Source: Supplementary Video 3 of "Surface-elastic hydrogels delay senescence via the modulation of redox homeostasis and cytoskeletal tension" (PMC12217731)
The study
The authors culture primary human bone marrow-derived mesenchymal stem cells (MSCs) on gelatin hydrogels of different surface stiffness (soft 3–5 kPa, moderate about 7–10 kPa, hard 20–40 kPa, or a soft-to-moderate-to-hard series) or on rigid tissue culture dishes, and test how the substrate affects cell ageing and function.

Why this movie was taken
It appears to belong to the cell motility assay. MSCs serially passaged on dishes or gels were reseeded on ordinary culture dishes for two days, then filmed by phase contrast in an incubation monitoring system; early-passage cells were also compared. The caption does not say which passage or substrate history this video shows. Single grey panel, no fluorescence. Coloured numbers and lines are manual tracks of the centres of nuclei (MTrackJ in Fiji), one colour and number per cell; colours do not report a marker. The methods state images every 15 min for 18 h; no clock or scale bar is visible in the two frames seen.

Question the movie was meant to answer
How far and how fast do individual cells of this culture condition move on a rigid dish?

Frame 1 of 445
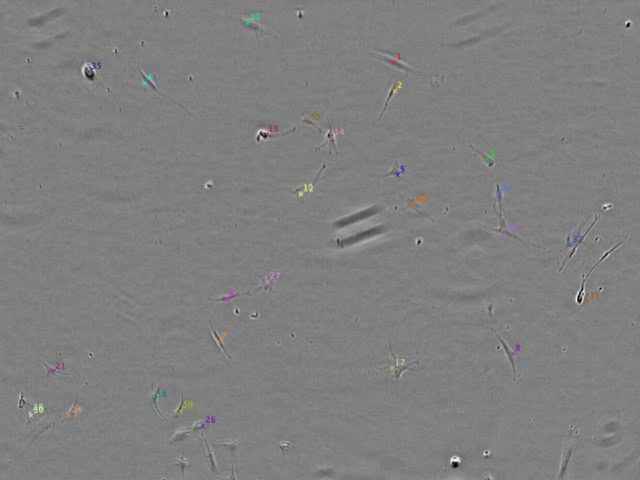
These are human bone-marrow MSCs on a rigid culture dish, adherent stromal cells that crawl one by one. In mesenchymal crawling generally, Rac- and Arp2/3-driven actin assembly pushes a lamellipodium forward, integrin adhesions grip the adsorbed matrix, and RhoA-driven myosin II contraction pulls the nucleus onward and frees the rear. Speed depends on how quickly adhesions turn over. In other work, MSCs passaged for long on plastic become large and flat, lose their spindle shape and are reported to lose migratory ability [PMC6503999]. Since all cells are filmed on the same plastic, tracking nuclei asks whether passage and earlier substrate leave a lasting effect on motility.

The cells are already attached and many are polarised, as expected two days after reseeding. Most are slim spindles (cells 1, 7 and 8), cells 2 and 13 carry a compact body with one long process, and cells 14 and 17 extend several arms, so they have probably not settled on one axis. Cell 31 is compact, and the long tail of an untracked neighbouring spindle reaches down to it. The compact, phase-bright cell 35 may be dividing, loosely attached or dying. The sparse culture leaves most cells free of contact inhibition, although a few touch or lie close together. The slender shapes hint at a less senescent population, but very flat cells give little phase contrast, and a single frame shows neither direction nor speed.

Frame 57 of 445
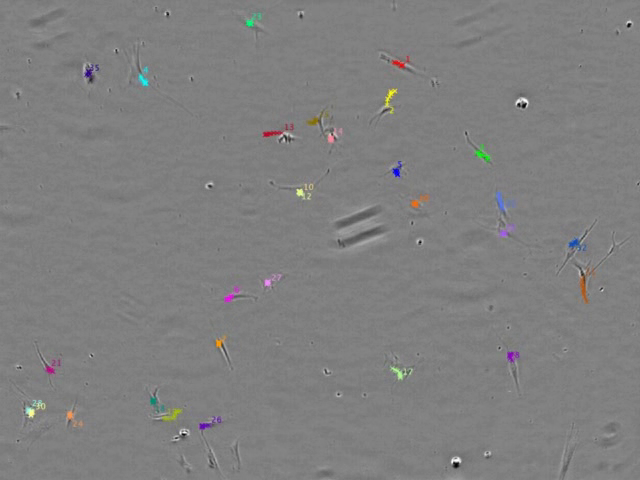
The MSCs are moving by pulling the cell body along processes they have extended. Cell 31 puts out its own forked front, toward the cells beside 32, and its body follows. The bodies of cells 2, 3 and 13 likewise advance toward their processes, cell 2's process shortening as the body follows. This fits actomyosin contraction against a gripped front while the rear releases, though neither adhesions nor myosin are visible. Protrusion alone is not enough: the cell labelled 10/12 grows a second long arm opposite the first, yet its nucleus hardly shifts, probably because the two ends pull against each other. Most tracks remain short.

Other cells stop crawling to divide. Cells 14 and 18 round up, phase-bright, for roughly an hour or less at 15 min per image; cell 18 then splits into two narrow bodies side by side, and cell 14 into two bodies that still touch. An untracked cell near 26 also rounds up and then lengthens. Mitosis is the best reading for 14 and 18, although no DNA marker shows it. Cell 32 rounds beside its long neighbour too, but I cannot resolve daughters. Cell 35 stayed compact for most of the interval and has only now lost brightness, making ordinary mitosis less likely than poor attachment or damage.

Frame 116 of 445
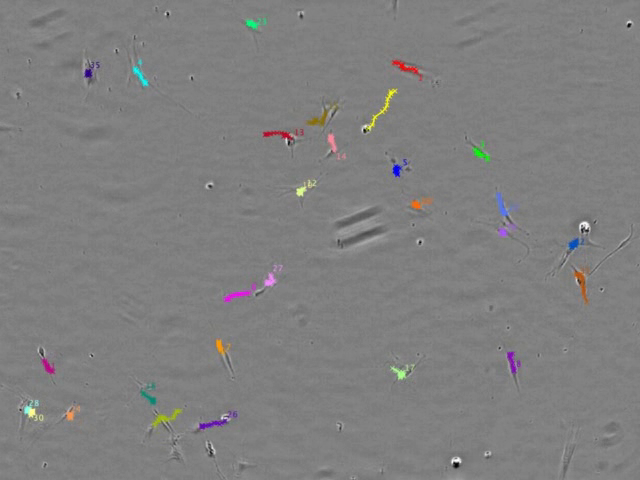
These MSCs continue to divide, and division interrupts their crawling. Cell 5 pulls in its processes, rounds up phase-bright near its starting point, then gives way to two small bodies that move apart and flatten. This is another clear case for mitosis, with integrin adhesions probably loosened and a contractile cortex rounding the cell before cytokinesis. The earlier daughters now part: one of cell 14's joins cell 15 while the other carries the track away, and one of cell 18's slides as a compact body to cell 19. Cell 24 also rounds for about an hour and respreads, but I cannot yet make out daughters. Cell 26, crawling as a spindle until now, and an untracked neighbour have just rounded up. Cell 2, among the furthest travelled, draws its process into its body and is round too. All three are perhaps entering mitosis, though partial loss of adhesion can also round a cell [PMC10165398].

Elsewhere, cell 6 has pulled its body along its process almost to cell 27. Cell 10/12 swaps its two-armed spindle for several shorter arms, yet its nucleus stays put, consistent with competing fronts. Cell 35 has spread into a multi-armed spindle, so my suggestion of damage looks unlikely. The untracked round cell gliding toward cell 32 shows no processes and covers ground several times faster than any crawling cell, so it is probably unattached and drifting with the medium.

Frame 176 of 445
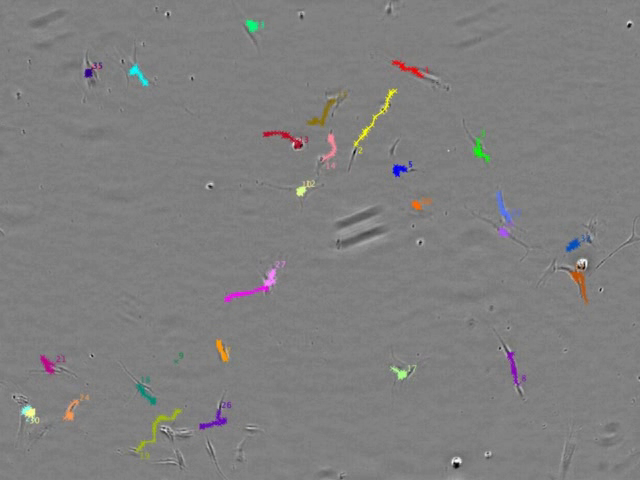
These MSCs go through division and then return to crawling, so rounding resets shape without ending motility. Cell 2's round body gives way to two small bodies, probably daughters. One lengthens into a spindle and carries the track onward in the mother's direction, while the other heads back along her path. Each presumably rebuilds adhesions and its own front. The sharp corner in cell 26's track is also a division: the rounded cell yields two spindles, one leaving quickly along the mother's heading and the other, tracked, setting off nearly at right angles. Cell 8 thickens and brightens, then splits into two spindles that move off in opposite directions along her axis. Cell 21 rounds up and later sends out a spindle to either side of its track. Cell 24's two bodies have separated, the tracked one continuing away from the other. Cell 5's untracked daughter likewise becomes a spindle.

Cell 7 draws in its process and rounds, and cell 13 is compact and bright; neither outcome is clear. Cell 6 has reached cell 27, become briefly round, and left a body there, so its stop is probably another division rather than simple arrest by contact. Cell 19 keeps travelling. Cell 10/12 again stretches long arms without moving its nucleus.

The untracked round cell lingers beside cell 32 for over two hours, so free drift alone looks too simple; it may be loosely tethered.

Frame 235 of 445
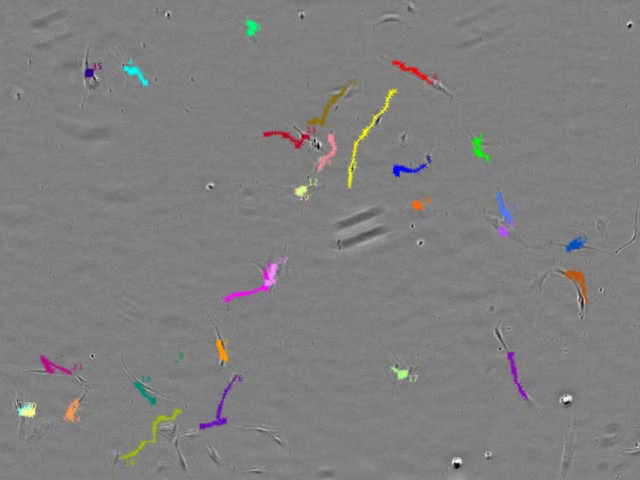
The MSCs keep alternating between division and crawling, and the heading taken after division does not last. Cell 13's rounded body separates into two: the tracked one lengthens into a spindle, while its sister stays compact and bright and moves off toward cell 14, making mitosis the best reading. At the head of cell 15's track, one of the two cells there rounds phase-bright for under an hour and then draws out into an elongated form, probably dividing, although two daughters are not yet separate. Cell 7 has re-extended as a spindle, with a small process at its other end that may belong to a sister.

Cell 2's tracked daughter runs on, stops, then backs up, while her sister reverses from the mother's path and now follows her. Such turns probably mean Rac-driven protrusion switched to the opposite end. Cell 5's tracked daughter lingers, then sets off quickly with a compact body, perhaps because few mature adhesions hold it back. The tracked daughters of cells 8, 21 and 26 continue on their headings. A dense cell body slides back from cell 31's advanced front toward its starting point, leaving a long thin process behind. By contrast, cells 10/12, 17 and 35 keep their arms but hardly move, and the tracked body from cell 6 shifts only a little along cell 27.

The untracked round cell passes from cell 32 to cell 31, slides along it, comes free and glides over open dish, supporting temporary tethering followed by drift.

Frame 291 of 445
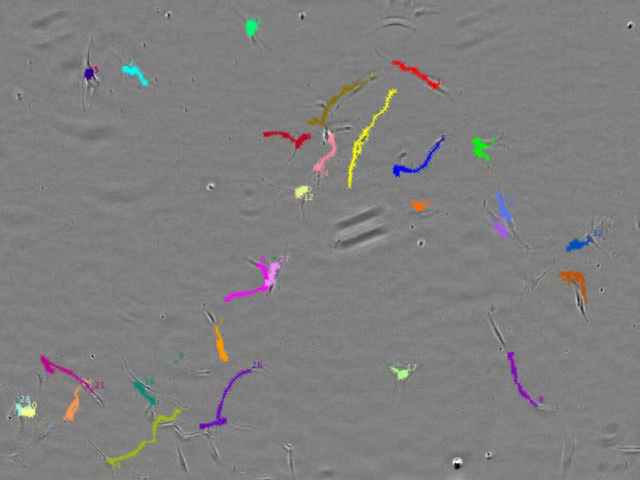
Several MSCs now hold one polarity for roughly two hours and travel steadily as spindles. The tracked daughters of cells 8, 21 and 26 advance by about a tenth to a quarter of a spindle length per hour, 21 reaching cell 24, and the cell leading track 15 also crawls on smoothly. Cell 5's tracked daughter keeps its heading, so its slender front has probably become stable, while its sister turns back toward the division site. Cell 2's daughter continues retracing the mother's path, but her sister leaves that path, lengthens sideways and reaches cell 13's compact daughter. A small body left from the rounding at track 15 now parts from the leading cells and crawls the opposite way, completing a probable division. Cell 7's sister also becomes visible, leaving one end of the old cell as the tracked daughter climbs from the other. Daughters therefore choose fronts independently, rather than inheriting one lasting axis.

The tracked daughter of cell 6, long beside cell 27, moves off in a new direction. That suits contact inhibition of locomotion: in neural crest, contact suppresses Rac1 and protrusion locally and favours the free edge [PMC2913244]. Her probable sister remains at the opposite end of cell 27. Cell 32 shifts toward its neighbour. Cells 10/12, 17 and 35 stay spread but nearly stationary, so motility varies widely within this culture.

The untracked round cell glides out of view, supporting free drift.

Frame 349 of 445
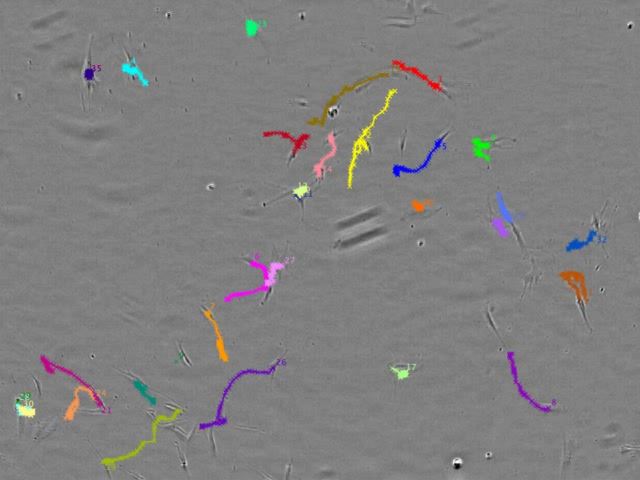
Some of the fast MSCs are slowing while others keep going, so runs here end cell by cell as each leading front loses traction or polarity. Cell 5's tracked daughter ends her run and stays put with a process still extended ahead. Cell 2's daughter halts partway along the mother's path, cell 7's tracked daughter climbs its process and then stalls, and cell 1 scarcely advances. By contrast, cell 8's tracked daughter keeps almost the same pace as before, and 26's crawls on but begins to bend toward a new heading. The leader of track 15 also continues, with a second spindle trailing behind it. Cell 24 curves until it lies beside cell 21.

The tracked daughter of cell 6 leaves cell 27 only a short way, which weakens my reading of contact inhibition as a decisive escape.

Cell 13's untracked daughter, compact ever since its birth, reaches the start of cell 15's track, becomes fully round and phase-bright and stays so for about two hours without visible daughters. Rounding in the clear divisions here lasts about an hour or less, so poor attachment is more likely than ordinary mitosis.

Cell 10/12 stretches a long arm again while its nucleus stays put. A further track number now appears there, so more than one nucleus may be present.

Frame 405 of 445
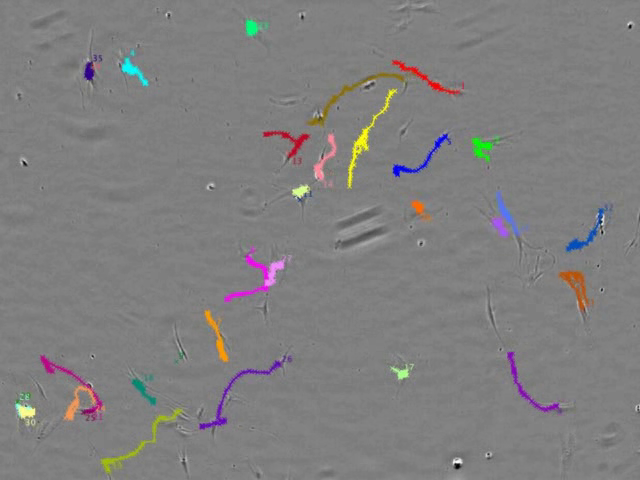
These MSCs are still mostly in short, interrupted runs, with rounding continuing late in the film. The spindle trailing along cell 15's path contracts, rounds up, and within about half an hour is an elongated pair of dark bodies, so it is probably dividing. Cell 32, after climbing steadily along its neighbour, becomes bright and compact, then elongated. It could also be dividing, with the cortex rounding and then stretching toward cytokinesis, but two separate bodies are not yet clear. Cell 13's untracked daughter, at the start of cell 15's track, loses its round outline and lengthens for about an hour, then draws up compact again. It has therefore regained some adhesion without spreading fully.

Reversal is as common as arrest. Cell 7's tracked daughter, which had stalled at the far end of its run, turns and crawls back down the path it came by. Cell 1 waits for much of the interval, then advances in a burst with its front still in place. Cell 8's tracked daughter slows, the leader of track 15 has curved and slowed, cells 5 and 26 only creep, and cell 21 bends back toward cell 24's track, perhaps because contact favoured another front. The spindle between cells 2 and 5, probably 5's sister, shortens and tilts to a new axis with little travel. Cells 10/12, 17 and 35 remain anchored.

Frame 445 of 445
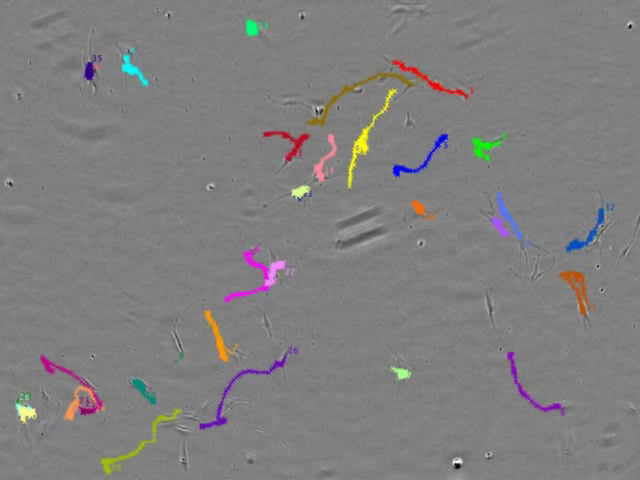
The MSCs end the film as a mixed population: a few still crawl, many stay anchored, and rounded cells are respreading. Cell 32 loses its phase-bright, compact form and becomes two small bodies drawn out in line along its neighbour, then puts out slender arms; these are probably daughters rebuilding adhesions, though the neighbour overlaps them. The pair of bodies beside cell 15's path separates and flattens, confirming that division as far as shape can. By contrast, cell 13's untracked daughter is again compact and phase-bright at the start of that track; it still attaches poorly, and its fate is open.

Cells 1 and 15 gain a little ground, while 8 and 26 nearly stall. Cell 7's tracked daughter completes its return almost to the mother's original position, then leaves the old path sideways, its nucleus following. Cell 5's probable sister shortens further, then becomes three-armed with almost no net travel, as if new fronts formed before one won.

Over the whole film, the furthest travellers end about one and a half to two spindle lengths from their starts, but 10/12, 17 and 35 barely move. The many probable divisions argue against uniform senescence; substrate history cannot be inferred from this movie alone.

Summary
Human MSCs crawl singly on plastic, probably by actin-driven protrusion and actomyosin contraction; neither is labelled here. The film holds 75 distinct images, which at the stated 15 min each spans about 18.5 h. By about 5 h (frame 116), cell 2 had pulled its body several nuclear diameters along its process and rounded, while 10/12 and 17 extended arms without displacement. Division is common throughout. Cells 14 and 18 (about 1–2 h), 5 (3–4 h), 2, 24, 26, 21, 8 and 7 (rounding between about 3 and 7 h) and 13 (about 8 h) each contracted, most of them fully rounding, and later gave two separating bodies, best read as mitosis. Cells 6 and 32 and one cell on track 15 probably divided too, as did several untracked cells. From about 10 to 14.5 h (frames 235–349), the tracked daughters of 8 and 26 and the leader of track 15 ran persistently, and 5's daughter ran until about 12 h. By the end most had slowed, while cell 1 advanced in a late burst and cell 7's tracked daughter had turned back.

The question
This movie answers partly. Frames 1 and 445 show the spread in displacement, and frames 116, 235 and 349 show its timing. The furthest travellers (26, 19, 15, 1 and 8) ended roughly one and a half to two spindle lengths from their starts; steady runs covered about a tenth to a quarter of a spindle length per hour. Cells 10/12, 17, 20, 23 and 35 barely moved. Path and net distance differ: cell 2's lineage, cell 7's and cell 31 travelled far but reversed. Most runs lasted a few hours. Absolute speeds cannot be given without a scale bar. At least ten of about 27 tracked cells appear to divide, and each lineage was followed through only one daughter, so many tracks join a mother to one daughter. Corners in them, such as cell 26's, can be divisions rather than turns. Whether passage or earlier substrate altered motility is not answerable here; it needs matched movies.

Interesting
First, some cells retrace old paths. Cell 2's tracked daughter and, for a time, her sister moved along the mother's route, cell 7's tracked daughter crawled back almost to her origin, and cell 31 reversed. Deposited matrix might guide them, since in other work cell migration can follow a long-lived spatial memory [PMC8257581], though chance reversal is possible. The retracing is fairly clear, the cause uncertain. Fibronectin staining after filming, and comparison with simulated random walks, would test it.

Second, mobile spindles coexist with anchored, multi-armed cells (17, 35). I am confident of this difference. It could reflect competing fronts, stable adhesions or early senescence. Live paxillin imaging, then p16, SA-β-gal and EdU staining of the same cells, could separate these.

Third, division often splits headings. Daughters of 8 and 7 left in opposite directions, 26's at about a right angle, and those of 2 and 5 took different headings and then changed them. Confidence is good that pairs separate, lower that polarity is truly reset, because spindle orientation alone could set the first directions. An H2B reporter with tracking of both daughters, compared with undivided cells, would test this.

